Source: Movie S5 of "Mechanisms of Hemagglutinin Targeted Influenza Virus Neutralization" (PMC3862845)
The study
The authors use live-cell imaging, single-particle assays, Western blots and electron microscopy to examine how human antibodies that bind influenza hemagglutinin (HA), on its head or its stem, act on the virus.

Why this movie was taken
It belongs to a cell-free, single-particle fusion assay. A/Puerto Rico/8/1934 (H1N1) particles were incubated for 30 min with 15 nM stem-binding antibody CR6261, then bound to receptor proteins in a glass-supported planar lipid bilayer in a microfluidic flow cell and filmed by TIRF. A companion movie uses 1500 nM. Three panels show the same field: left, merge (overlap white); centre, virus (magenta); right, antibody (green). Virus membranes carry the lipophilic dye R18 at self-quenching density, so its signal can brighten if the dye is diluted into another membrane; CR6261 carries Alexa Fluor 488. The printed clock runs from -3.2 s to 72.0 s; at t = 0 the pH drops from 7.4 to 5.0. Exposure 200 ms; scale bar 2 µm. Images were enlarged 4-fold by interpolation; contrast is 25% higher than in the companion movie.

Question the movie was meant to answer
How do the virus and antibody signals of individual particles behave before and after the pH drop at this antibody concentration?

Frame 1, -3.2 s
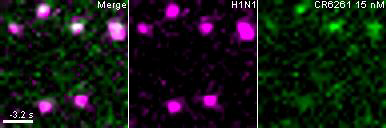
Six influenza particles, or tight clusters of them, sit docked on the planar bilayer at pH 7.4, each a compact R18 spot with its dye still concentrated in the viral envelope. On each virion, HA trimers do two jobs: their membrane-distal heads bind the receptors, while their stems hold a spring-loaded fusion machine. In an infected cell, endosomal acid releases that machine: fusion peptides insert into the target membrane, and several neighbouring HAs refold together to pull the two membranes into one. Here the buffer change will replace the endosome. If the lipids merge, R18 should dilute into the bilayer, brighten as quenching is relieved, then spread away.

CR6261 is known to grip the HA stem and hinder this refolding while leaving the head free, consistent with these antibody-treated particles still attaching. The test is whether 15 nM leaves enough HAs unoccupied for fusion. Alexa 488 signal clearly coincides with three of the upper particles but is near background on the others, so bound antibody probably differs between virions; a weak signal does not prove a bare particle. The largest R18 spot may be a bigger virion or an unresolved cluster. No spreading dye halo is evident, as expected before acid arrives.

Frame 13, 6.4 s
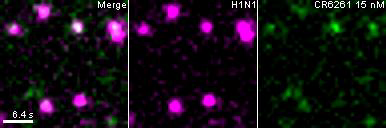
Acid has now reached the virions, yet none has visibly fused: 6.4 s after the pH drop, every R18 signal remains compact, with no sustained brightening or spreading halo. Fusion at pH 5 commonly waits many seconds for enough neighbouring HAs to open and grip the target membrane. HAs free of CR6261 may already be extending fusion peptides, which this assay cannot see, so it is too early to tell antibody inhibition from the normal lag.

CR6261 still sits on the most strongly labelled particle, so acid has not stripped it off quickly; changes on the weaker particles are within flicker. The diffuse background in the antibody channel starts falling just before the printed zero and is less than half its starting level by 0.8 s. This is probably fluorescein, which similar assays put on the bilayer so that its quenching by acid marks the pH drop (PMC3150058, PMC3578201). The 1500 nM companion loses a background of much the same size, which argues against free antibody being washed out. The largest R18 spot now appears two-lobed, with antibody mainly toward one lobe, favouring two adjacent, unequally labelled virions over one large particle.

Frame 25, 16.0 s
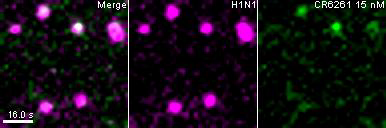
All seven virions, counting the cluster as two, still have their lipids to themselves after 16 s at pH 5: each R18 spot stays compact, with no lasting brightening or outward spread. The two-virion cluster looks broader at 9.6 s but then returns to its former size, so this is not dye escaping into the bilayer.

CR6261 remains on the most strongly labelled virion and on the upper one next to it. Since this antibody is known to grip the prefusion stem, its persistence fits HAs held in that state, although bound antibody alone cannot show their conformation. Fusion needs several adjacent HAs to refold together, so even scattered antibody could break up productive groups and lengthen the wait. But the virions with little visible antibody have not fused either, so occupancy does not yet predict outcome, and so few particles still within a plausible lag cannot establish inhibition. The cluster's antibody signal flickers but keeps recurring on the same lobe, supporting unequal labelling.

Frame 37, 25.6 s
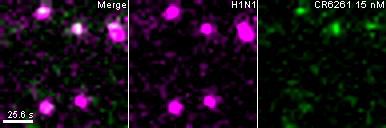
The least antibody-labelled upper virion, the small one at the edge of the group, has merged its lipids with the bilayer. Its R18 spot is intact at 17.6 s, flares brighter and broader at 18.4 s as dilution relieves quenching, becomes a diffuse cloud about 2 µm wide by 19.2 s, and has thinned into background by 20.8 s. A detaching virion would vanish without this flare and halo. Enough of its HAs probably escaped CR6261 to refold together and join at least the outer leaflets. R18 reports only lipid mixing, so full pore opening remains unknown. The long wait and sudden release fit a slow search for a productive HA group followed by fast lipid diffusion.

This virion was not antibody-free. Its CR6261 signal flickers from frame to frame, but averaged over time it stands clearly above background before fusion and stays at about the same level afterwards, so some antibody-bound HA remains at the site while the lipid spreads.

The clearly labelled virions stay compact and keep their antibody, as protection would predict. However, the two weakly labelled lower virions also remain unfused, so one event cannot establish that occupancy decides outcome.

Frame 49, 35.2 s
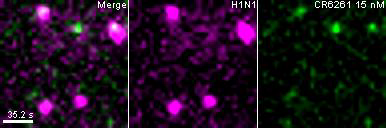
The virion with the strongest CR6261 signal has now merged its lipids with the bilayer, so visible antibody does not guarantee protection. Its R18 is compact at 28.8 s, begins to broaden and brighten at 29.6 s, shows a bright core inside a halo at 30.4 s, a diffuse cloud by 32 s, and is nearly lost in background by 35.2 s. Enough neighbouring HAs probably lacked antibody where the virion touched the bilayer, while bound HAs elsewhere stayed locked. This weakens my earlier reading that labelled virions were being protected.

CR6261 stays as a compact spot at that site while the lipid spreads away, so the particle did not simply detach. The antibody-bound HAs are therefore not diffusing freely in the bilayer. Either the membranes are only hemifused, leaving HA on the viral side, or a pore opened but matrix attachment, receptor binding or antibody crosslinking holds HA in place. R18 cannot distinguish these.

The other upper particles and both weakly labelled lower virions remain unfused, consistent with chance playing a large part in timing.

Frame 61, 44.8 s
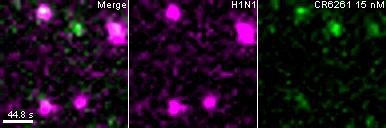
No further virion fuses in this interval: the labelled upper particle, the two-virion cluster and both lower virions keep compact R18 to 44.8 s. The cluster looks broader and a lower virion sprouts a short extension in the last frame, but both are within earlier flicker, so neither yet counts as lipid release. The labelled upper particle's R18 has slowly grown since the start without a halo, whereas the middle lower virion's has not. Its dye may be slowly losing quenching, but the cause is unclear.

At the second fusion site, the R18 haze has thinned as dye dilutes through the bilayer, but a faint compact remnant keeps recurring there. It is stronger than antibody light leaking into the R18 channel would probably explain, so some dye probably remains in the viral envelope. CR6261 stays there as a compact spot about 15 s after lipid mixing, so the antibody-bound HAs remain corralled, whether by hemifusion, matrix or crosslinking.

The unfused virions are probably still waiting for a productive HA group. In other work, HAs that refold without capturing a membrane become inactive (PMC4755761), so their odds may be shrinking. The left lower virion carries a little CR6261: averaged over time, a weak spot coincides with its R18. A second faint antibody spot about 1 µm away has no R18 and is not on a virion.

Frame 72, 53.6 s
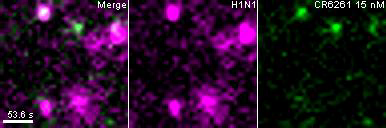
The lower virion nearer the middle, with little visible CR6261, has merged its lipids with the bilayer: its R18 is compact at 52.0 s, flares brighter and wider at 52.8 s as quenching is relieved, and by 53.6 s surrounds a bright core with a cloud over 2 µm wide. The core is probably dye still draining through the fusion site. After more than 50 s at pH 5, this virion still had enough active HAs to form a productive group, so acid inactivation had not shut it down, and low visible antibody did not ensure early fusion.

R18 haze also appears beside the two-virion cluster at 52.8 s and strengthens at 53.6 s, while a bright core remains. One member has probably released lipid while the other stayed intact. The two sites lie about 5 µm apart, so their near-coincidence is probably chance.

The upper labelled virion and left lower one remain unfused; the latter's extension disappeared, confirming flicker. CR6261 still marks the second fusion site some 24 s after lipid mixing, so its antibody-bound HAs remain confined. The compact R18 remnant there is at its clearest near 51 to 53 s, fitting dye still held in, or exchanging with, that viral envelope.

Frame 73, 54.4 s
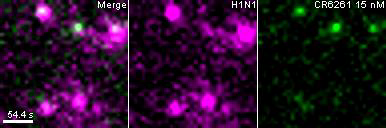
The two-virion cluster has very probably released lipid too: R18 haze persists into a third frame, is at its strongest so far, and now lies more evenly around the core, reaching farther toward the second fusion site. Dye entering a fluid bilayer would spread about this far in 0.8 s. The bright core fits one member fusing while its neighbour keeps its envelope dye, though a single virion still draining would look similar. CR6261 remains compact on its usual lobe, and R18 on that lobe now looks a little dimmer, while the other lobe stays bright. The labelled member may therefore be the one fusing, but one frame cannot show that.

At the lower virion nearer the middle, the cloud is already thinning as lipid dilutes, yet a compact R18 core remains. Dye may be leaving slowly through a narrow fusion neck, or hemifusion may have trapped some in the inner leaflet. An unfused virion hidden in the same spot is also possible.

The upper labelled virion and left lower one broaden slightly, within earlier flicker, so neither counts as fused. CR6261 still marks the second fusion site.

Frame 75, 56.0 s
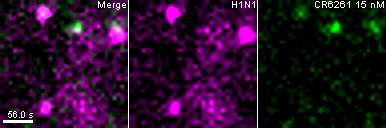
The lower virion nearer the middle keeps draining R18 into the bilayer: its core is ragged at 55.2 s, and by 56.0 s only a few weak specks stand above a broad, thinning patch. Most of its dye therefore left within about 3 s of the first flare, which fits a draining fusion site better than lasting trapping of the whole load. The remaining excess at the site means release is not yet shown to be complete, and a hidden neighbour fusing late remains possible. Even full drainage would not prove a pore, because R18 may flip between leaflets of a hemifused virion.

Lipid released near the two-virion cluster is also diluting. The lobe carrying CR6261 loses much of its R18 between 54.4 and 56.0 s, while the other lobe stays bright and the antibody keeps its place. This favours the more heavily labelled member as the one that fused, its antibody-bound HAs staying behind while its neighbour keeps its envelope dye, though display saturation and flicker limit the comparison.

The upper labelled and left lower virions remain unfused. The upper one's antibody dims in the last frame, within earlier flicker, while CR6261 at the second fusion site stays confined.

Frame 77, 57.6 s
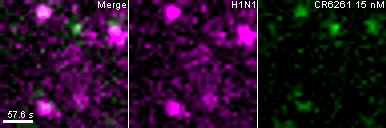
The lipid released by the last two fusion events keeps diluting through the bilayer, and no new virion fuses. At the lower site nearer the middle, a small compact R18 spot shows at 56.8 s and a dimmer patch at 57.6 s. A little dye is probably still leaving through the fusion neck or held in a remnant of the viral envelope, and its weakening favours slow drainage over an intact hidden neighbour.

The left lower virion keeps its lipid, and its weak CR6261 signal is one of its stronger flickers at 57.6 s. This signal has recurred on the virion's R18 since the start, so it carries a little antibody and has still not fused, while its neighbour with even less antibody has.

The upper labelled virion's antibody recovers, confirming that its dimming was flicker. The cluster's core stays compact, and CR6261 remains confined at the second fusion site.

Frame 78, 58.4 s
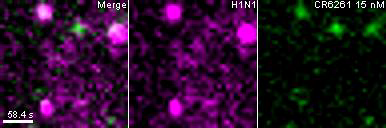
No new virion fuses in this 0.8 s. Lipid from the last two fusion events keeps spreading, and R18 now forms a faint, patchy haze between the sites. More than 5 s after release, dye diffusing at a typical bilayer rate of roughly 1 µm²/s or more would spread over several micrometres, so the two clouds have probably overlapped and their dye can no longer be assigned to one virion.

At the lower site nearer the middle, the residual R18 spot has faded to a weak streak little above this haze. That fits the last dye draining from the fused envelope, but this remnant has reappeared before, so complete release is not yet certain.

The cluster keeps a bright, compact core, still consistent with one unfused member. The upper labelled and left lower virions also retain their lipid. Antibody on the left lower virion dips in this frame, as it often has before; the signal that seems to shift away from it belongs partly to the separate antibody spot nearby that has no R18. CR6261 stays compact at the second fusion site.

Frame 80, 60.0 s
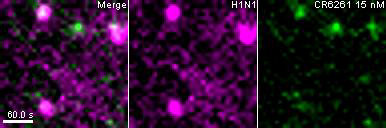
No further virion fuses in these 1.6 s; the system is mainly diluting lipid already released. At the lower fusion site nearer the middle, the weak R18 streak breaks into specks at 59.2 s and no compact remnant stands out at 60.0 s, so that envelope has probably given up nearly all its visible dye about 7 s after release began. The patchy R18 above it is no stronger than the shifting background and is better read as mixed, diluted dye than as a new release.

The cluster loses the haze beneath its core but keeps the bright core, as expected if one member has fused and its lipid has dispersed. CR6261 lies toward the core's upper edge, where R18 has been dimmer since about 55 s, while the opposite lobe stays bright. The remaining dye therefore probably belongs mostly to the less-labelled member, though flicker blurs any single frame.

The upper labelled and left lower virions keep their lipid after 60 s of acid. CR6261 remains confined at the second fusion site some 30 s after lipid mixing.

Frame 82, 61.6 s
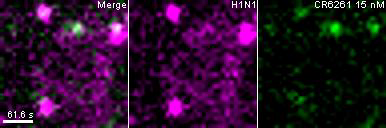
No further virion releases its lipid in these 1.6 s. The upper labelled virion, the left lower one and the remaining core of the cluster all keep compact R18, so even after about a minute at pH 5 they have not assembled a productive HA group. R18 from the earlier fusions persists as a faint haze with no bright source, fitting dye diluted through the bilayer. R18 at the second fusion site is part of this shifting haze plus the weak remnant that has recurred there, and does not show a new release.

CR6261 stays compact at that site, so the antibody-bound HAs remain confined. On the cluster, CR6261 overlaps R18 more in this frame, but averaged over the last few seconds it stays on the upper lobe, where it was before fusion, while the R18 centre has moved toward the other lobe. That supports the labelled member having lost its dye. Antibody on the left lower virion flickers brighter and then dimmer around its weak average. The upper virion's antibody dims again, within earlier flicker.

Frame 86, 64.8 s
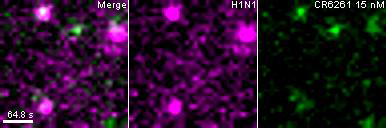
Lipid already released keeps thinning through the bilayer, and no new fusion can be confirmed. At the second fusion site the surrounding R18 haze has cleared by 63.2 s, but a small compact R18 spot reappears there in that frame, on top of the confined CR6261. With no halo around it, this is probably the envelope remnant flickering, not a new release.

The cluster's remaining core narrows to a compact spot at 64.0 s, then broadens at 64.8 s with faint R18 just below it, while its CR6261 signal looks more diffuse. The other virions stay sharp, so general defocus is unlikely. The second member could be starting to release lipid, but this cluster has broadened and recovered before, its lower lobe stays bright, and its antibody is within its usual range of flicker, so one frame cannot settle it.

The upper labelled and left lower virions keep their lipid. Antibody on the upper one recovers, so its dimming was again flicker. The weak CR6261 on the left lower virion persists, and antibody remains confined at the second fusion site.

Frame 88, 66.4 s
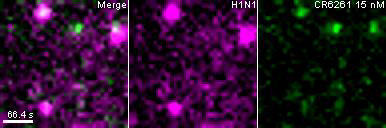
The cluster's remaining virion has not released its lipid. Faint R18 still lies just below and beside its core at 65.6 s, but by 66.4 s the core is compact and bright with no expanding cloud. CR6261 also tightens back into a sharp spot, so the possible release I raised at 64.8 s was probably flicker.

That CR6261 spot sits about half a micrometre above the R18 centre in both new frames, as it has on average since the cluster's fusion. Antibody has kept its place on the upper lobe while R18 there has dimmed, so the more heavily labelled member is probably the one that fused, losing its dye while its antibody-bound HAs stayed confined, as at the second fusion site. The signals still partly overlap and the bright R18 is saturated, so this is an inference.

The left lower virion shows brief R18 haze at 65.6 s but is compact again at 66.4 s, and the upper labelled virion is unchanged; neither has visibly fused.

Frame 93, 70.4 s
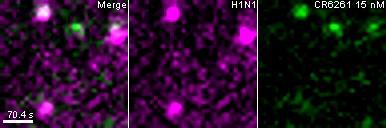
No further virion fuses in these 4 s: the upper labelled virion, the left lower one and the cluster's remaining core keep compact R18 after 70 s at pH 5. The left lower virion's outline changes slightly but never grows into a halo. CR6261 may still be breaking up productive HA groups here, or unbound HAs may have refolded without capturing the bilayer and become inactive; persistence alone cannot separate these.

CR6261 keeps to the upper side of the cluster's R18. Antibody favoured that lobe before any fusion, so its position alone proves nothing; the evidence is that R18 has retreated toward the other lobe while the antibody has not moved. The labelled member probably fused, although R18 still overlaps it at 68.0 and 69.6 s, through light from its bright neighbour or dye left behind.

At the second fusion site, CR6261 remains confined about 40 s after lipid mixing, arguing against rapid antibody release or free HA diffusion. Both fused and unfused sites carry visible antibody, so labelling still does not predict an individual particle's fate.

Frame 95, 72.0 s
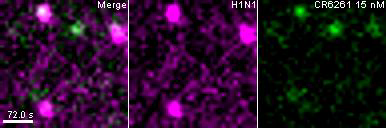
No further virion fuses before the movie ends at 72 s. The upper labelled virion, the left lower one and the cluster's remaining core keep compact R18, and the lower one's skewed outline at 71.2 s has recovered by 72.0 s. The faint R18 between them only fluctuates, consistent with diluted dye plus background.

CR6261 ends weaker and more diffuse on the cluster, which has flickered this way before, so antibody release cannot be inferred. It remains clear on the upper virion, whose R18 spot has grown by nearly half since the start without ever throwing a halo: its dye may have slowly lost some quenching, but it has not fused visibly. CR6261 stays compact at the second fusion site, so its antibody-bound HAs remain confined some 42 s after lipid mixing.

Overall, of seven virions, three clearly mixed lipids, beginning at about 18, 30 and 53 s, and one cluster member, probably the labelled one, very likely did at about 53 s. Thus 15 nM CR6261 can leave enough HAs free for fusion even on a visibly labelled virion. In the 1500 nM companion all four particles are strongly labelled and none fuses in its 34 s, in line with heavier occupancy blocking fusion, but two particles had fused here by then, so so few cannot give a rate. Whether 15 nM slowed fusion needs untreated particles.

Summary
Influenza HA binds receptors through its head. At low pH, neighbouring HAs refold together to join viral and target membranes. CR6261 is known to grip the stem and block this refolding. Before acid, about seven virions, counting one cluster as two, held compact R18 on the bilayer. After the drop to pH 5.0, none visibly fused for over 17 s. A weakly labelled virion then flared at 18.4 s and released its lipid, and the most strongly labelled one followed from 29.6 s. A lower virion with little visible antibody began at 52.8 s, its residual dye fading over about 7 s. One cluster member very probably fused from 52.8 s too; R18 then dimmed on the antibody-bearing lobe while the antibody stayed, so it was probably the labelled member. The labelled upper virion, left lower virion and remaining cluster core kept their lipid to 72.0 s. Staggered timing fits chance assembly of productive HA groups from unoccupied HAs.

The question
Largely answered for these few particles. Before acid, R18 is compact on every particle; CR6261 clearly marks some and, averaged over time, weakly marks two more. After acid, three particles release R18 as flares and spreading clouds (18.4, 29.6 and 52.8 s), a fourth very probably does, and three keep theirs to 72.0 s. CR6261 does not visibly spread with the lipid: at the second site it remains compact at 35.2, 56.0, 61.6 and 72.0 s. Antibody elsewhere flickers but persists on labelled particles. So 15 nM permits fusion, even on a labelled virion. In the 1500 nM companion, all four particles carry strong antibody and none fuses in 34 s; here two had fused by then. Small numbers, display saturation, the companion's shorter time and no untreated control leave delay, the degree of inhibition at 15 nM and full pore opening unresolved.

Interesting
1. CR6261 stays confined about 42 s after lipid mixing at the second site, with a faint compact R18 remnant that is strongest near 51 to 53 s. Hemifusion, matrix attachment, receptor binding or antibody crosslinking could hold HA there, and trapped inner-leaflet dye would fit hemifusion. Confinement is fairly certain at this site; the remnant is less so, because some of it may be antibody light leaking into the R18 channel. Compare Fab with IgG, and add a content dye to detect pores.

2. The most strongly labelled virion fused, and probably the labelled cluster member too, while less-labelled ones did not. Local occupancy at the contact patch may matter more than total antibody, though chance could explain it. In single-virion work on stem antibodies, occupancy well short of complete stops fusion by breaking up groups of neighbouring HAs (PMC4755761). Confidence is low. Calibrate antibody number on hundreds of virions and relate it to fusion time, varying the dose.

3. The third virion lost its last dye over about 7 s, whereas the first thinned into background within about 3 s. A narrow fusion neck could slow drainage, as could a larger virion or dye trapped in the inner leaflet; a hidden neighbour is possible. Confidence is low. Film faster without saturation, with lipid and content dyes, and size virions by correlative electron microscopy.

